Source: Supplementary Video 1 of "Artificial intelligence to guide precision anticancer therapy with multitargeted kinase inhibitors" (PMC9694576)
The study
The authors use a graph neural network, CancerOmicsNet, to predict how cancer cell lines respond to kinase inhibitors, and test selected predictions with live-cell imaging of cultured breast, pancreatic and prostate cancer cell lines.

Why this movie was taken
It is one drug-treated well from those tests. Panc 04.03 cells (human pancreatic adenocarcinoma) are kept in 10 µM JNJ-7706621, an inhibitor of CDKs and of Aurora kinases A and B. A vehicle (DMSO) control was filmed separately. Red is a nuclear label (Incucyte Nuclight Red, delivered by lentivirus) used to count nuclei; the grey background is the transmitted-light image (probably phase contrast; the paper does not say). Single panel, IncuCyte S3, 10× objective, 384-well plate. The printed clock runs from 0 to 3 days; 38 frames, so about 2 h apart if evenly spaced. Field 1.75 × 1.29 mm; scale bar 400 µm.

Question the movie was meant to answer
What happens to the number of cells over three days in this drug?

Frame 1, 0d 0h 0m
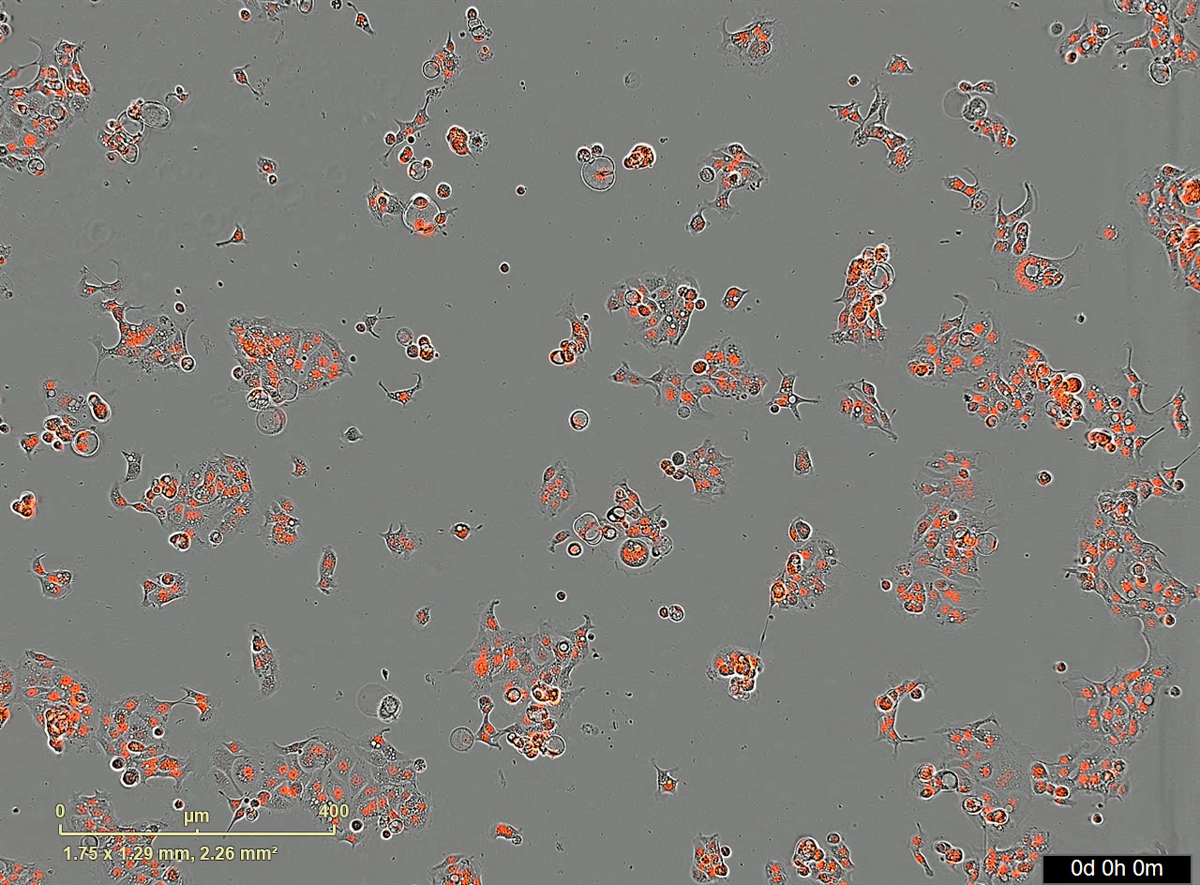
Panc 04.03 pancreatic carcinoma cells grow as adherent epithelial islands, held together by cell-cell contacts and spreading from their free edges. Islands normally enlarge as cells copy their DNA under CDK2, enter mitosis under CDK1, build a spindle with Aurora A, and segregate chromosomes and complete cytokinesis with Aurora B. JNJ-7706621 targets all of these kinases. In HeLa cells at 1-3 µM it was reported to delay exit from G1, arrest cells at G2/M and cause re-replication of DNA without division; in lymphoma cells it also raised apoptosis over several days (PMC6897291). The nuclear label therefore tests whether nuclei still multiply, hold steady or disappear. Nuclear number and cell number could diverge if cytokinesis fails.

At clock zero the culture is sparse, with ample open substrate, so crowding should not limit growth. Most cells are spread in flat islands with compact, labelled nuclei, while single cells and some island borders extend thin protrusions. A few broad cells with large nuclear areas suggest that size and ploidy already vary. Rounded, refractile cells sit on and beside the islands; they could be mitotic, loosely attached or dying, and one frame cannot separate these. Large, hollow-looking spheres are probably swollen or vacuolated cells; the vehicle well has similar ones at the same clock. This is the baseline; nothing here can yet be attributed to the drug.

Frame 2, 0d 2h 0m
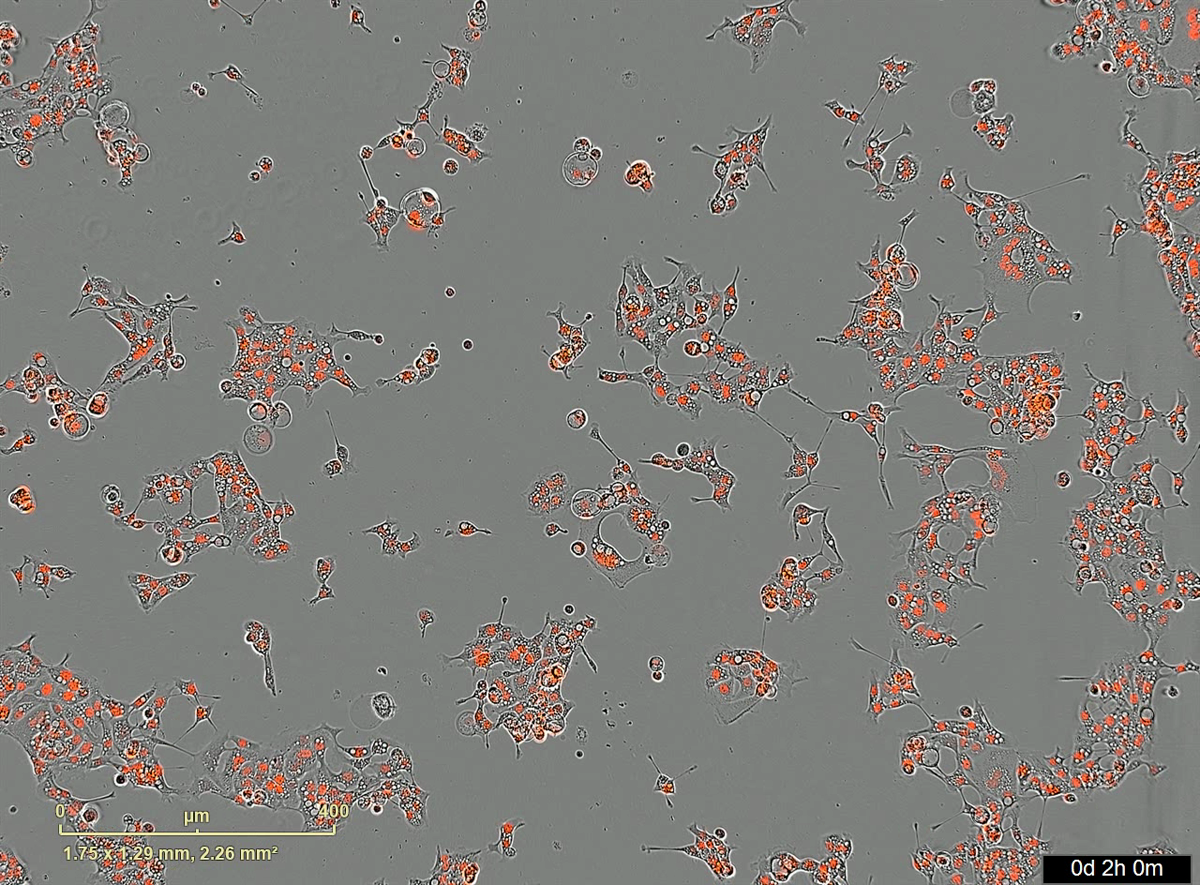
The cells have remodelled their cytoplasm and shape within two hours, too soon for cell-cycle arrest to change their numbers much; nuclear labelling shows no obvious gain or loss. Nearly every island is now packed with round, clear cytoplasmic vacuoles, which were fewer and smaller at clock zero. They are probably swollen endosomes, lysosomes or macropinosomes. Cells in the vehicle well, and in a well given the kinase inhibitor PP1, show only scattered vacuoles at the same clock, so this inhibitor is the likely trigger. Such rapid swelling could reflect altered endolysosomal traffic, perhaps an off-target effect at 10 µM, but no membrane marker identifies the compartment.

The cells are also motile and still adherent. Many border cells now extend long, thin processes, neighbouring islands have linked up, and gaps have opened inside others as cells pull apart while keeping some contacts. One previously piled-up cluster has flattened and spread. This probably reflects altered actomyosin tension and adhesion, though continued spreading after plating could contribute. Widespread death is not evident.

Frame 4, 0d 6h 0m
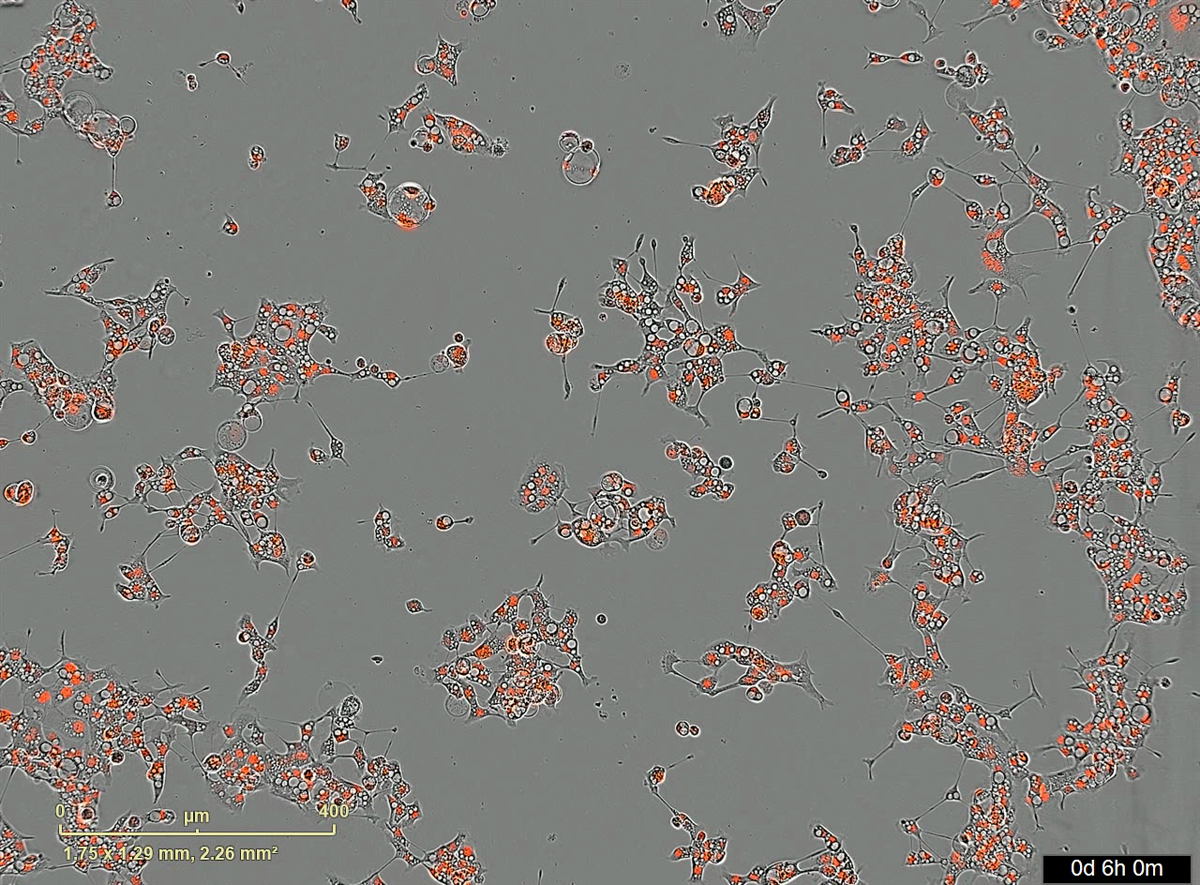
The cells are withdrawing their flat lamellae while their vacuoles keep swelling. Many vacuoles now match or exceed a nucleus in size and seem to press nuclei into irregular shapes. Growth from many small compartments to fewer large ones suggests fusion or osmotic swelling with too little membrane recycling. Blocked PIKfyve gives this picture in other cells, but that target is only a guess here.

As the cytoplasm contracts, islands loosen into networks of small cell bodies joined by thin tethers, most clearly where broad sheets spanned neighbouring islands at 2 h. These are probably stretched contacts and retraction fibres, left as actomyosin pulls on persisting adhesions. Cells still migrate and rejoin, and the ring-shaped central island has closed into a compact cluster.

The broad cells noted at the start appear to hold clustered or lobed nuclei in shared cytoplasm, so they were probably multinucleate before drug arrest could have produced them. Nuclear number shows no clear rise or loss, although six hours is too short to establish arrest.

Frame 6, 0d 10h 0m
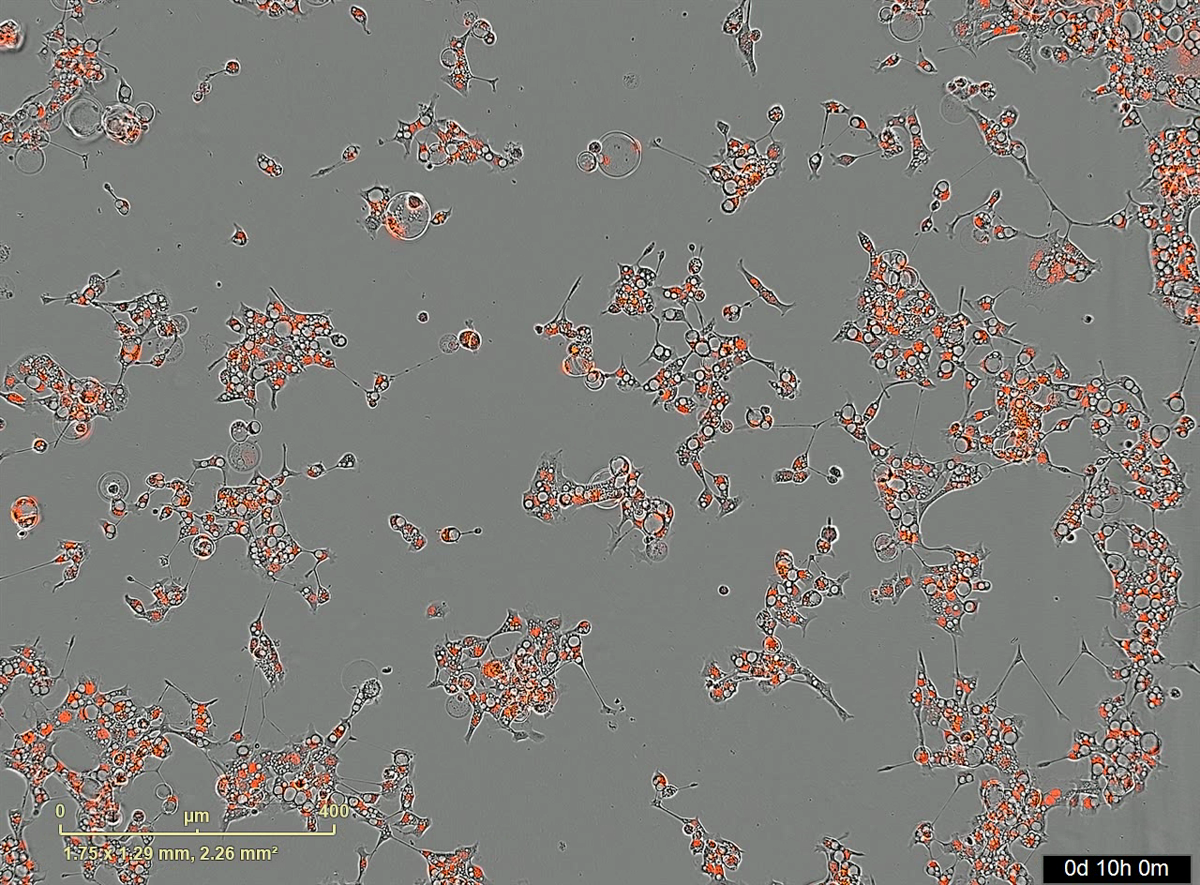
The cells now keep enlarging their vacuoles more than making new ones: fewer, larger spheres occupy much of many cell bodies, squeezing the labelled nuclei into wedges and crescents between them. This supports continued fusion or fluid influx, though neither can be watched directly at this interval.

Adhesion and motility persist despite the swelling. The central island is splitting at its upper edge while a small cluster crawls in to join its side, and two islands below and beside it have merged. On the crowded side, cells draw a loose mesh into denser clumps, and one bridge has formed a smooth concave edge, as expected where actomyosin tension pulls between anchored points. A broad cell's clustered nuclei have moved together about 80 µm, nearly all of it by 8 h, strengthening the multinucleate reading.

Nuclear number still looks roughly flat. No clear division is visible, but two-hour sampling could miss a brief mitosis. Some pale, thin-walled spheres have enlarged, perhaps individual cells ballooning, while widespread nuclear loss is absent.

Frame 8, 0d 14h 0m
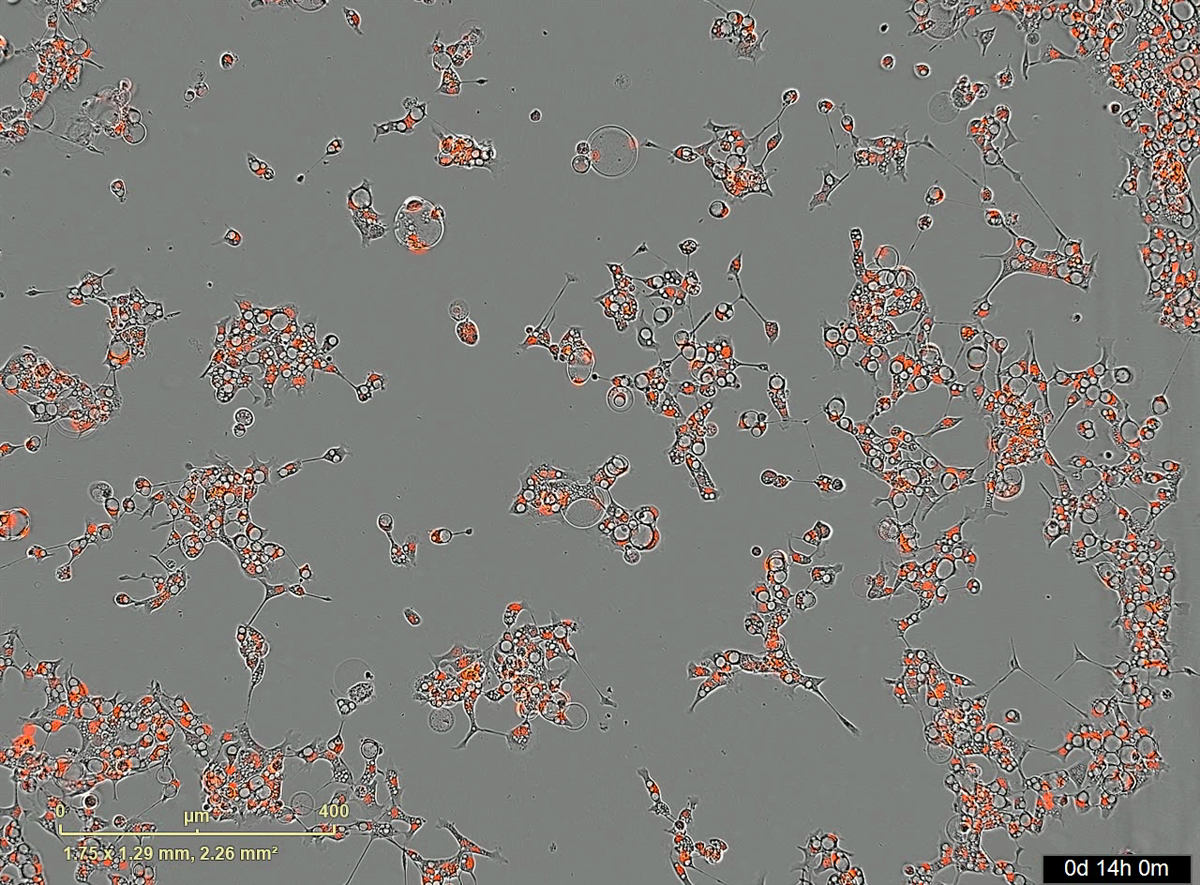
The cells keep pulling on their contacts and adhesions, so islands break, shorten and reconnect while nuclear number stays roughly flat. The concave bridge on the crowded side has given way; its cells recoiled into neighbouring clumps, and the island below has since regained a chain of contacts both above and beneath it. The multinucleate cell next to this region has drawn out into a taut strap, its nuclei lined up between stretched corners, as expected if one contractile body pulls on a few firm anchors. Thin branched processes nearby barely move, so some adhesions outlast the retreat of the cell bodies.

Vacuoles still enlarge, notably inside the small island near the centre, but more slowly than in the first hours. A few ballooned cells are now failing: a pale speckled sphere beside a left-hand island has gone, probably ruptured or detached, and in a swollen group near the upper left one large clear sphere has collapsed into a dull, speckled remnant while its labelled neighbours persist. This loss is local. The lack of clear nuclear increase fits a block to proliferation, but does not identify the arrest stage.

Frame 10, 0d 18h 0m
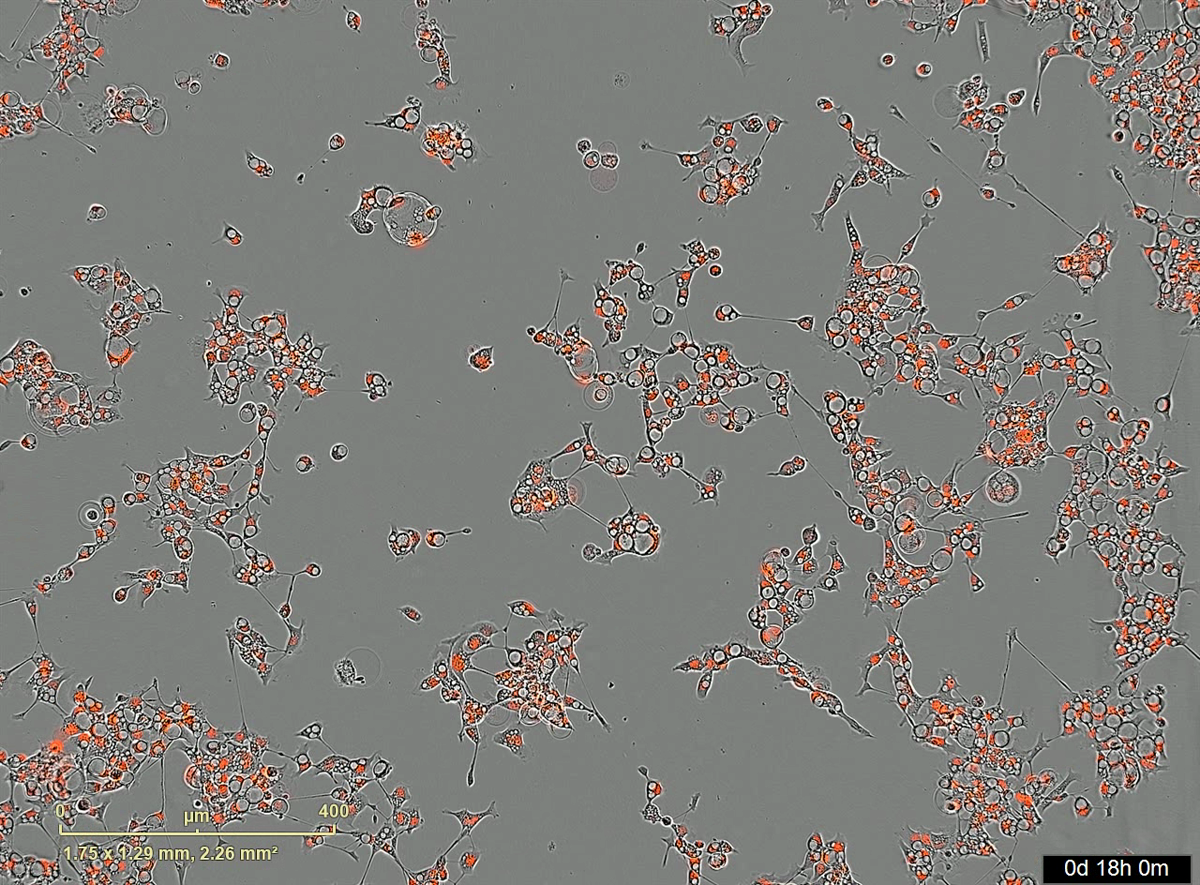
The cells still have working contractility and adhesion: they keep trading contacts while their vacuoles stay swollen. The multinucleate strap on the crowded side has lost its stretched corners and shortened to about half its length within two hours, then stayed compact. That recoil supports one contractile body held out by a few anchors. In the centre, the two halves of a vacuole-filled island have separated, leaving only a thin tether.

Contacts also form. Cells from the lower-left island have crawled upward in single file until their leading cells nearly reach the island above, so the swollen cells can still extend and migrate.

A large pale sphere near the top has shrunk abruptly while its two attached round cells persist, suggesting a fluid-filled bleb or ballooned cell that leaked rather than loss of the whole group. Vacuoles elsewhere change little, so swelling may be approaching a plateau. Nuclear number remains roughly flat, with no clear division or widespread loss: at 18 h this looks more like stalled proliferation than mass killing.

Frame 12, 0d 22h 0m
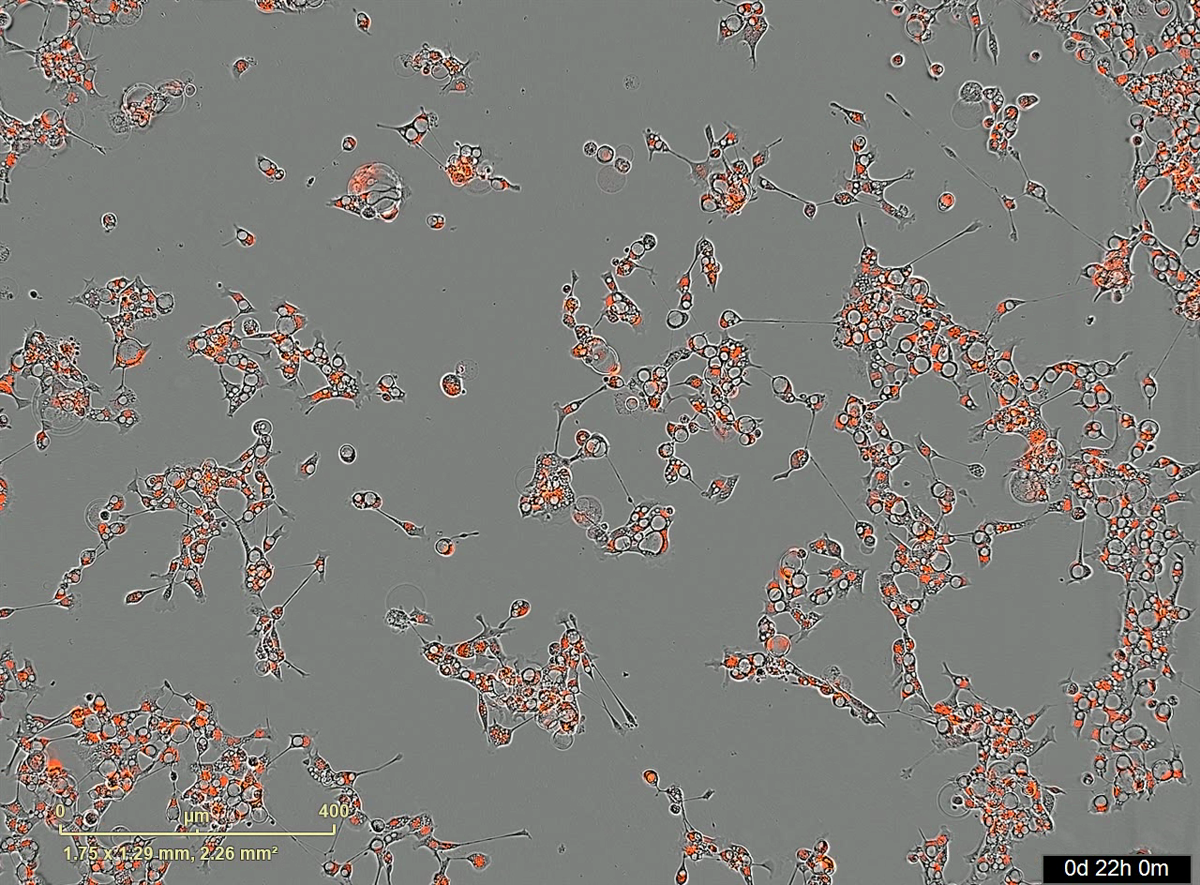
The cells keep remodelling through adhesion and contraction without clearly adding nuclei, consistent with proliferation being held back while motility persists. On the crowded side, a cell at the end of a two-cell tether has joined the neighbouring island within two hours, leaving its partner attached by a taut process about 150 µm long. Cells there draw together into more continuous strands, while the compact island at mid-left pulls into two lobes joined by a narrow bridge.

A broad, probably multinucleate cell on the crowded side narrows from a star into an elongated body, yet its rosette of nuclei stays together. A ballooned cell now presses against it; contact is visible, but fusion is not. Near the top, nuclear label spreads diffusely through much of a large sphere, perhaps because a nucleus is leaking or flattened, or simply out of focus.

Most other vacuoles change little, supporting a plateau. Nuclear loss remains local, and no division is clear.

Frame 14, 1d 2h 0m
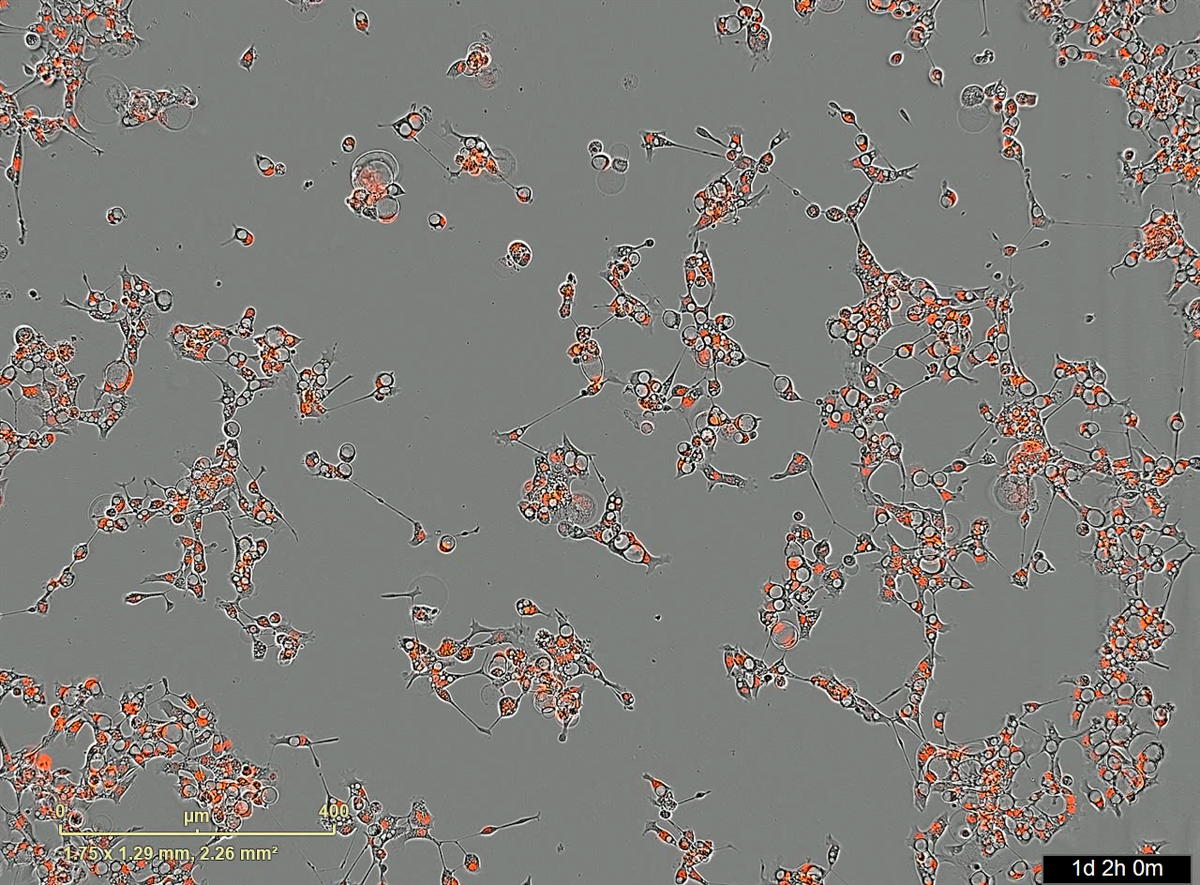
The cells keep exchanging contacts under tension, and after 26 h nuclear number is still about flat, with no clear division. This fits stalled proliferation in cells that can still contract and crawl. The two lobes at mid-left have come apart as their bridge failed, while one lobe has linked to the island below through a new chain of cells. On the crowded side, the long process from the tethered cell has disappeared, and that cell now appears to sit against the central island. Processes reaching up from the crowded island have become a cellular link to the group above.

The sphere near the top keeps its nuclear label, which shifts to one side and then back toward the middle. This makes simple leakage less likely than nuclei displaced inside a ballooned cell, though focus could contribute. The ballooned cell beside the multinucleate rosette keeps its own outline, so fusion remains unsupported. Other vacuoles persist without clear further growth.

